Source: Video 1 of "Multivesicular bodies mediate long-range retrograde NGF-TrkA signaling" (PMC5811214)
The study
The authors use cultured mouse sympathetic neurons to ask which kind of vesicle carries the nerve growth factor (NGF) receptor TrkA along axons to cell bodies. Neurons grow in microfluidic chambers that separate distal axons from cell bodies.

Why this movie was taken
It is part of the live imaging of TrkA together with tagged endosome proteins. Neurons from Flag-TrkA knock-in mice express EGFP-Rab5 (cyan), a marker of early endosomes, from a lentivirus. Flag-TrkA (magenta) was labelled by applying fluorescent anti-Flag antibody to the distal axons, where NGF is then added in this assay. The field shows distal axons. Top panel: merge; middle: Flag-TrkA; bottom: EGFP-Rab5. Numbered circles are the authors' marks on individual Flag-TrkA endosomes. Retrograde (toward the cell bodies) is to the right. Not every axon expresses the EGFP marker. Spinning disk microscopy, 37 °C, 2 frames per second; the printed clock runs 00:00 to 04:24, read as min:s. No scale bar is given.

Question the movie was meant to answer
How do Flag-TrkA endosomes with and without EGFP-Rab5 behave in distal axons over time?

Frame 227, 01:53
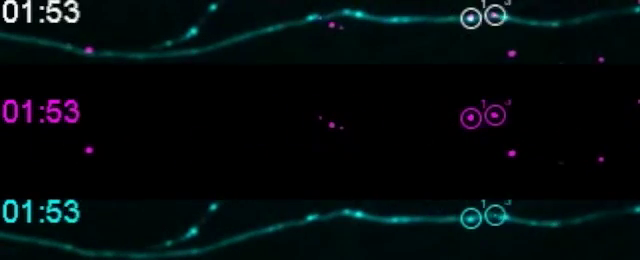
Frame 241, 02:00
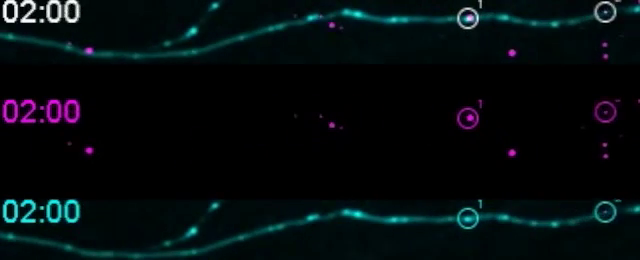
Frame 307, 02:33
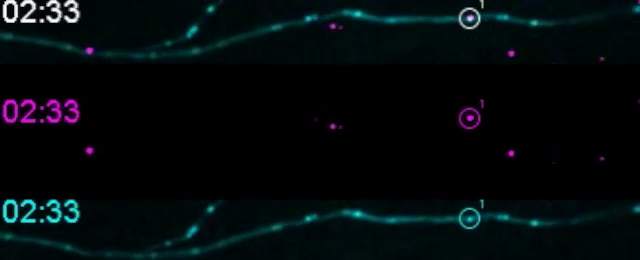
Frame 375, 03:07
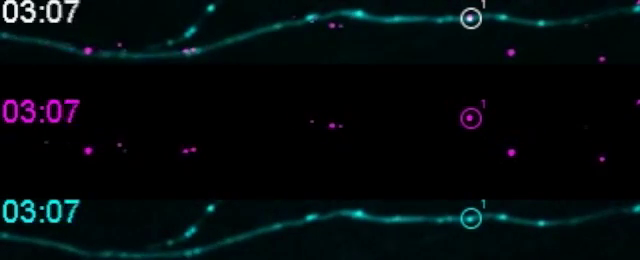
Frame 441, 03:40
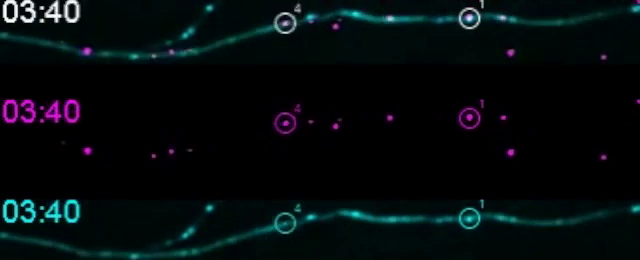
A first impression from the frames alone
A dim TrkA punctum and a Rab5 brightening travel retrograde together for about sixteen seconds. Frames: both signals set off from the same place, pass the parked vesicle and are still together at the end, with the Rab5 peak slightly ahead midway. This is the clearest exception to parked Rab5-positive TrkA. Inference: a motile early endosome, a carrier caught while losing Rab5, an elongated organelle with separate TrkA and Rab5 domains, or two organelles moving in step. Both signals are weak.

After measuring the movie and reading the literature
Brief shared ride of TrkA and Rab5
In one event, a faint growth-factor-receptor spot and a patch of the early-endosome marker Rab5 move together toward the cell body for a few seconds; the later part is unclear because fixed spots of both colours lie in the way, and the paper already counts such carriers as a minority.

TrkA, the receptor for nerve growth factor, is taken into axons and carried to the cell body. The authors conclude that late, multivesicular carriers do most of this work, while TrkA vesicles bearing the early marker Rab5 mostly sit still. The first reader picked out an apparent exception.

Two tests come first. Repetition could not be tested: neither other movie carries Rab5. And the amount of Rab5 that seems to travel is within what the axon shows elsewhere: 37% of equal windows at other sites reach the same size. So I do not claim that Rab5 was carried past the parked vesicle or handed over.

What stands is shorter. In this one event, a dim TrkA punctum moves toward the cell body at frames 314-321, and a Rab5 brightening moves with it. A tracker that ignored TrkA found the same Rab5 path with three background settings, within 3 pixels at frames 314-317 and 6-8 pixels ahead at 320-321. None of four usable control tracks on this axon carries sustained Rab5, although isolated points do. A fifth control was set aside because it lies mostly off the axon line. Shifted copies of the path pass a test on every point in 0.1-0.3% of cases, but pass a test on the mean in 4%, or 9% with a wide window. The bright parked TrkA vesicle gives no comparable Rab5 peak, so colour leakage is excluded.

The later part is unclear. The 8-10 pixel Rab5 lead appears where a Rab5 spot was already present, and a faint TrkA spot also comes and goes at the place where TrkA seems to pause (15 of 30 frames before the event). TrkA is not visible at frame 334, and at 335 the tracker's Rab5 lies 5-17 pixels behind it. Being together at the end is suggestive only, because another Rab5 spot was already there.

I infer a Rab5-positive TrkA endosome on a short run (about 60%). Two organelles in step remain possible, and maturation cannot be tested without Rab7.

The class is already in the paper: few Rab5-positive TrkA puncta are carried retrogradely, about 14% co-transport is plotted, and about a fifth of Rab5-positive puncta are scored retrograde; their speeds are plotted too. The printed kymograph, apparently from this movie, leaves this stretch out. Long retrograde Rab5 runs are reported in hippocampal axons. What is left as new is an unmarked example and an encounter that these pixels cannot establish.

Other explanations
Two separate organelles moving in step: about 22%. For: a Rab5 stretch without TrkA also occurs (frame 290); the offset grows to 10 px. Against: same path and slowing for the first part; fast uncircled Rab5 stretches are rare (two, plus one doubtful, in 301 updates).
One long organelle with separate TrkA and Rab5 domains: about 5%. Against: the lead appears where resident spots of both colours lie.
Carrier losing Rab5 during maturation: about 6%. No Rab7 channel; the summed Rab5 signal is too noisy to show a fall.
Artefact or chance fluctuation: about 7%. Bleed-through is excluded, but background fluctuation of this size is common in wide windows.
Consecutive exposure as the source of the lead is not a rival for co-movement, and I no longer reject it: the 'pause' that argued against it may be a resident TrkA spot. In Fig. 2c the Rab7 carriers show TrkA displaced forward, the opposite sign, so a fixed delay is not demonstrated either.

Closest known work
PMC5811214 (the source, opened): nearest. Same neurons and markers; quantifies Rab5+ TrkA retrograde movers as a minority. What is left is only an unmarked single example and an ambiguous meeting with resident spots.
PMC6385319 (opened by passages): Rab5 endosomes in hippocampal axons move long distances with retrograde bias; APPL1 endosomes co-transport TrkB. Different neuron, receptor and longer runs.
Delcroix 2003 and Deinhardt 2006: not opened; known only through the source's introduction, which says Rab5 was found with retrograde NGF/TrkA, and that only Rab7+ TrkB vesicles made long runs.
PMC7239660: abstract opening only; Rab5-to-Rab7 replacement, not axonal.

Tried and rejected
Bleed-through: rejected. My own claim that travelling Rab5 was conserved: withdrawn after the noise test. My own rejection of exposure delay as the cause of the lead: withdrawn because of the resident TrkA spot. Control track D: set aside as mostly off the axon line. Velocity correlation of 0.85: given no weight, since both tracks were linked by the same eye. Continuing TrkA to x = 186 at frame 347: rejected, about 74 px in about 2 s, with a faint intermittent spot already near 190. The first frame-difference run failed for memory and was redone.

